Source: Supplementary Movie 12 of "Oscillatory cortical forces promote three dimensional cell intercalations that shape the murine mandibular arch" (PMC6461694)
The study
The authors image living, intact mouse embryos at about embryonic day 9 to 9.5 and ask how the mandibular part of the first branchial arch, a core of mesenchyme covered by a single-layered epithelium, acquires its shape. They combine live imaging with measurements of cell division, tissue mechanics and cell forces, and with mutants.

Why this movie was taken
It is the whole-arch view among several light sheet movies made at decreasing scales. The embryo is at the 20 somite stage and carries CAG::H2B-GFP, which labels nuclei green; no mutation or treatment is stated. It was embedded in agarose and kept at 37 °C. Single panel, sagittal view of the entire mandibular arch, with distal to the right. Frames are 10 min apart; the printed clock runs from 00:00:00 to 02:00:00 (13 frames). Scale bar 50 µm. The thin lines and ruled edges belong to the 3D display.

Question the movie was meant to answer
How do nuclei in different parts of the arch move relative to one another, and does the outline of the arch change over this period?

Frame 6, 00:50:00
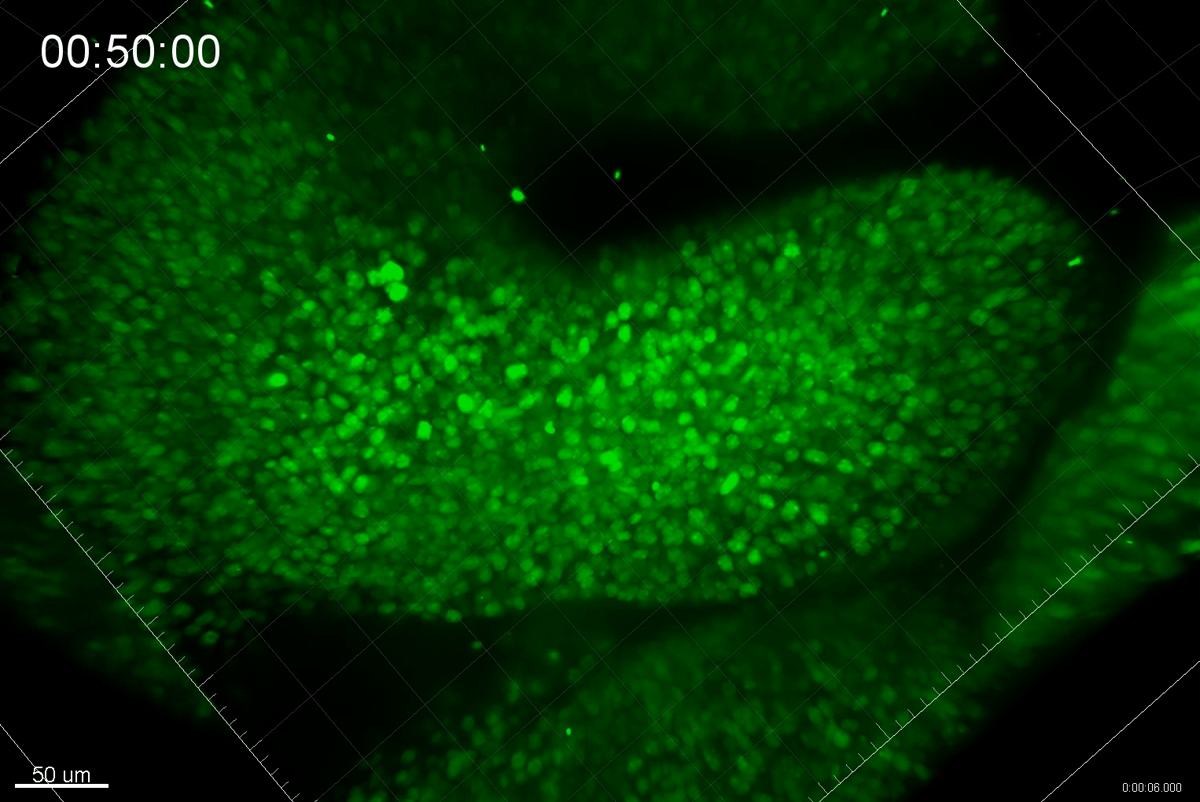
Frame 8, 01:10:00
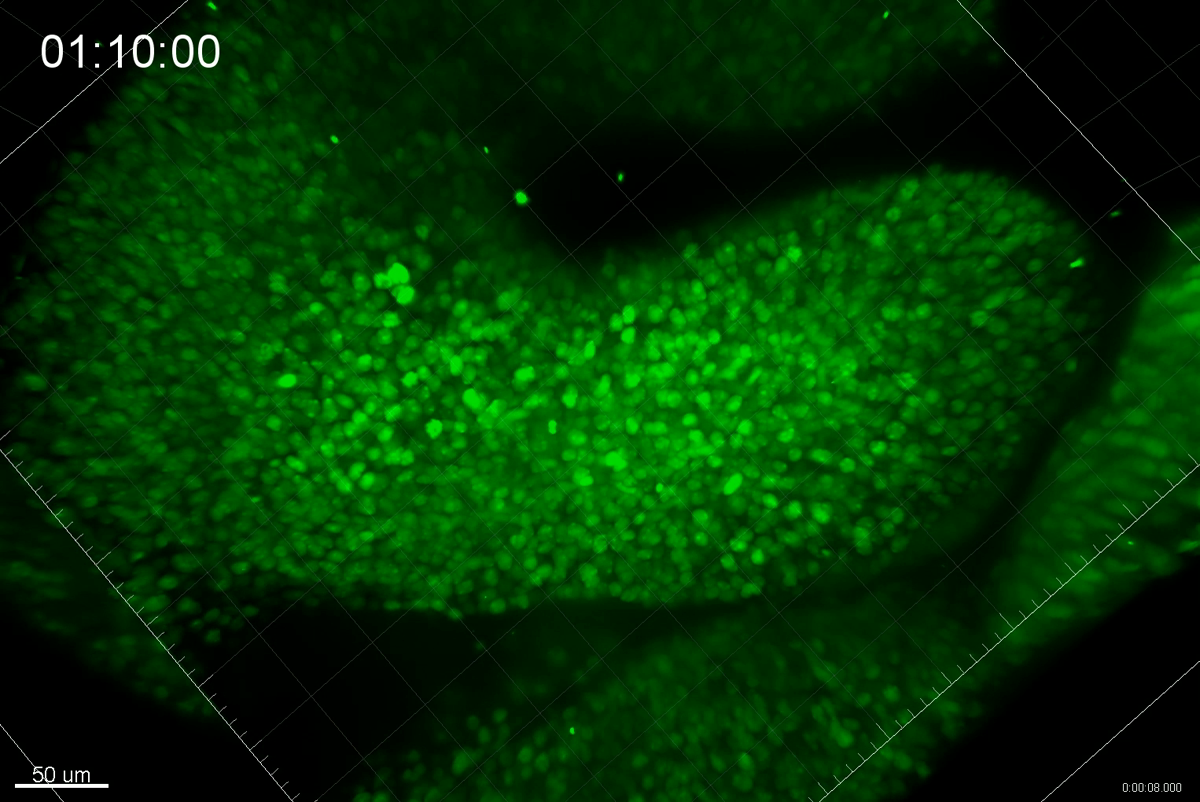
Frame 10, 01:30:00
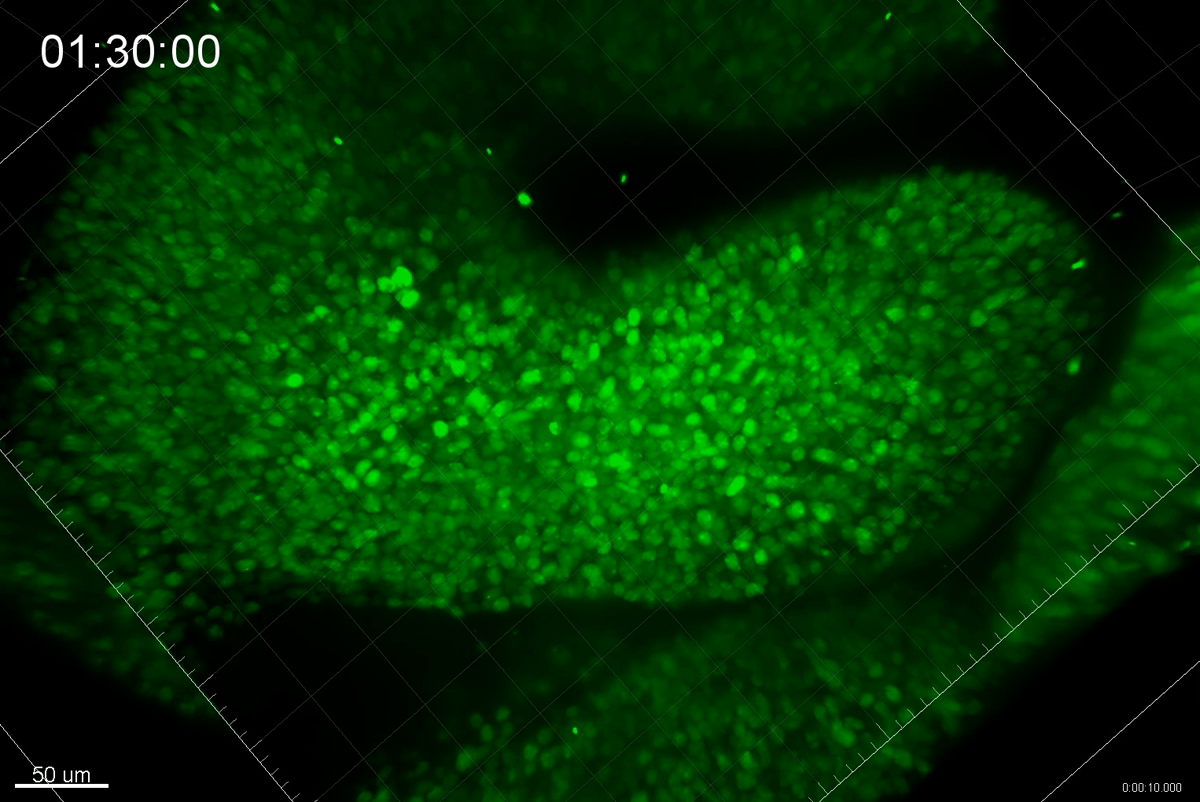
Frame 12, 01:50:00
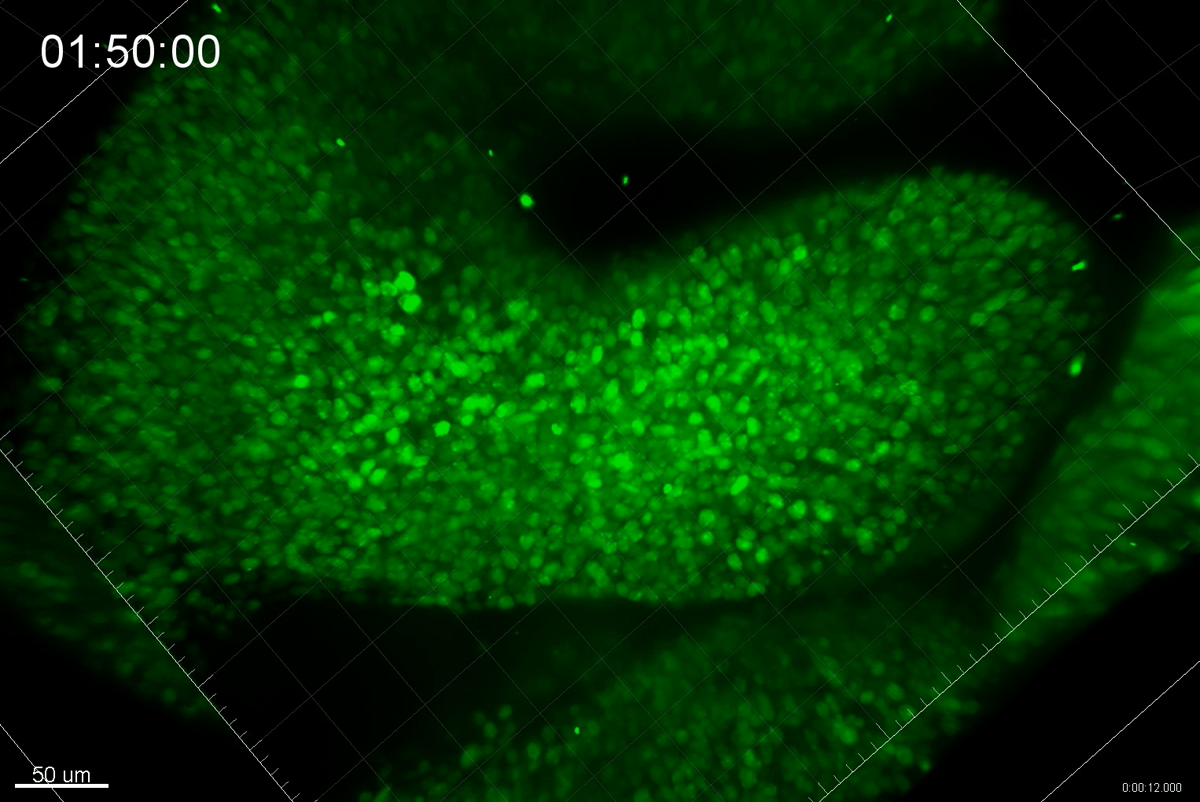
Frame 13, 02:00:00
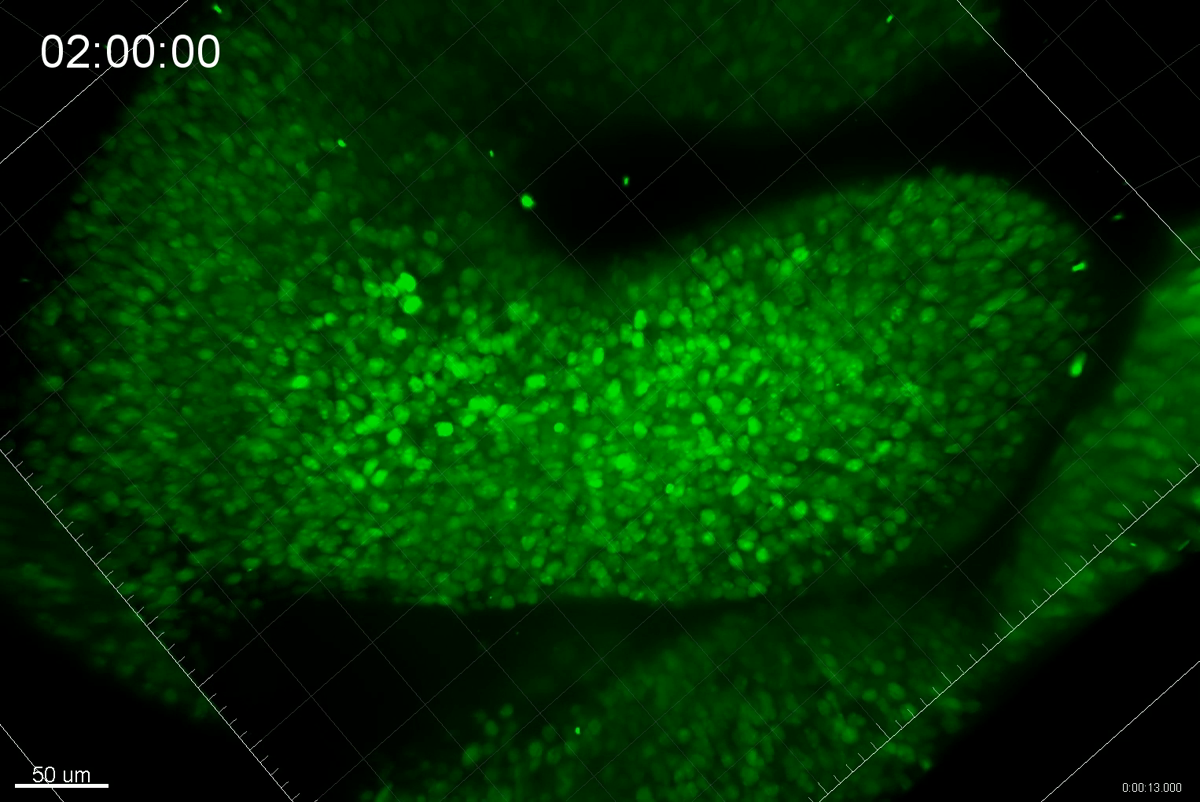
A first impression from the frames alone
The middle of the arch draws in from both sides while the distal bulb keeps its width. Seen: nuclei along both margins of the proximal and middle arch move toward the core. My notes put the narrowing at about 4% from 01:10 to 02:00, against about 1% in the distal arch and 0.7% between loose bodies outside. Drift fades over this period, but the narrowing keeps its pace to the last interval. Inference: this is a local shape change that makes a waist proximal to a bulb, as mesenchymal convergence would. Rolling of a curved surface or relaxation after mounting could still contribute, since this is one projection.

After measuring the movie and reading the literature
Jaw arch narrows mid-way while tip stays wide
Over the last 50 minutes of this movie of one mouse embryo, the near and middle parts of the future lower jaw narrow by about 4% while the rounded tip narrows by only about 1%, which is the movement the authors themselves report, although in this view the arch does not get longer as it narrows.

What could not be tested comes first: there are no raw volumes, so view rotation cannot be removed, and no membrane label, so neighbour exchange cannot be scored. All numbers for this movie come from one embryo.

The mouse mandibular arch changes from a rod to a waist and a bulb. The first reader saw the middle draw in from both sides while the bulb keeps its width. That is in the pixels. From 01:10 to 02:00, 20 of 20 patch columns in the proximal and proximal-middle arch narrow by more than 2%, against 1 of 6 next to the bulb and 1 of 12 in it. Regional strain is about -4% against -1.1%, while loose bodies shrink together by about 0.5%. Upper-margin patches in the middle move inward in 40 of 42 and lower-margin ones in 42 of 42, whichever loose body is left out; in the bulb both margins shift the same way. The tracker recovers a synthetic waist and finds none where none was imposed.

Some measurements go against a simple reading. The whole field shrinks about 3.4% in the first six frames, so early raw narrowing should not be counted. The pace eases in the last two intervals, though less than the drift. The second arch also narrows somewhat. Above all, the arch does not lengthen here: bead-scaled length falls 1-2%. The corner counter also skips a step at frames 5-6, so the clock is probably 10 minutes short afterwards.

The narrowing repeats in Movie 11, the one other movie that could be measured: -3 to -5% in the middle and -1.8% at the distal edge of the grid in its second half, with a less even pattern in its first half. As that is an optical plane, a turning rendered view is a weaker rival, though a tilted face or turning bulb may still contribute.

The cellular cause is inferred. The source counts intercalation in 30 of 48 middle groups against 2 of 44 distal groups (Supp. Fig. 3C), which fits. "Extension" is not seen in this view, and the paper's own strain plot has long-axis strain near or below zero across the narrowing middle (Fig. 2i); its culture table gives only a width/length ratio (Supp. Fig. 2E).

The finding is the paper's own: stated in the text with this movie cited, plotted in Fig. 2i and shown in Fig. 3c, with its reported loss in Wnt5a mutants. The limb bud paper opened proposes a related idea without net narrowing. Verdict: a confirmed observation that is already reported; narrowing without visible lengthening is a minor open point for 3D registration.

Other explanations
Tilt or bending in one projection: about 13% as main cause, likely a contributor. For: the bulb shortens along its length and both its margins shift the same way. Against: in the middle, margins move oppositely about a nearly still centre, which rolling of a convex surface does not give; Movie 11 is an optical plane. A flat oblique face turning 5-6 degrees could mimic it (my estimate, not excluded).

Relaxation after mounting: about 9%. For: drift and field shrinkage decay, and the narrowing slows somewhat in the last two intervals. Against: it slows less than drift and is regional.

Perspective or scale change: explains most of the early raw narrowing, not the late part (about 0.5% of 4%).

Tracking or display artefact: under 3%.

Uneven growth alone: not tested here; the paper's growth model argues against it.

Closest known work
PMC6461694 (opened; the source) is the nearest: same movie, stage, region and movement. Left as new: only numbers for Movie 12, removal of bead scale, and the note that this view shows no lengthening.

PMC2903592 (opened at selected passages; limb bud): growth models point to oriented cell behaviour, perhaps convergence balanced by proliferation. Differs in organ and in expecting no net narrowing.

PMC7327709 (abstract opening only): stiffness differences and anisotropy in the mouse mandibular arch; mechanics, not tissue flow.

PMC6347453 and PMC7331463 (abstract openings only): arch patterning, not shape change.

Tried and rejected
Rejected as the cause of late narrowing: global drift, shared scale change, dependence on one loose body, tracker bias, and simple rolling of a convex surface. Rejected as evidence: early raw narrowing (frames 1-6), since loose bodies shrink nearly as much; full-frame Movie 11 strains, contaminated by dark static areas; false early positions of two loose bodies. Dropped on recheck: a delayed onset, and the claim of a fully constant pace.

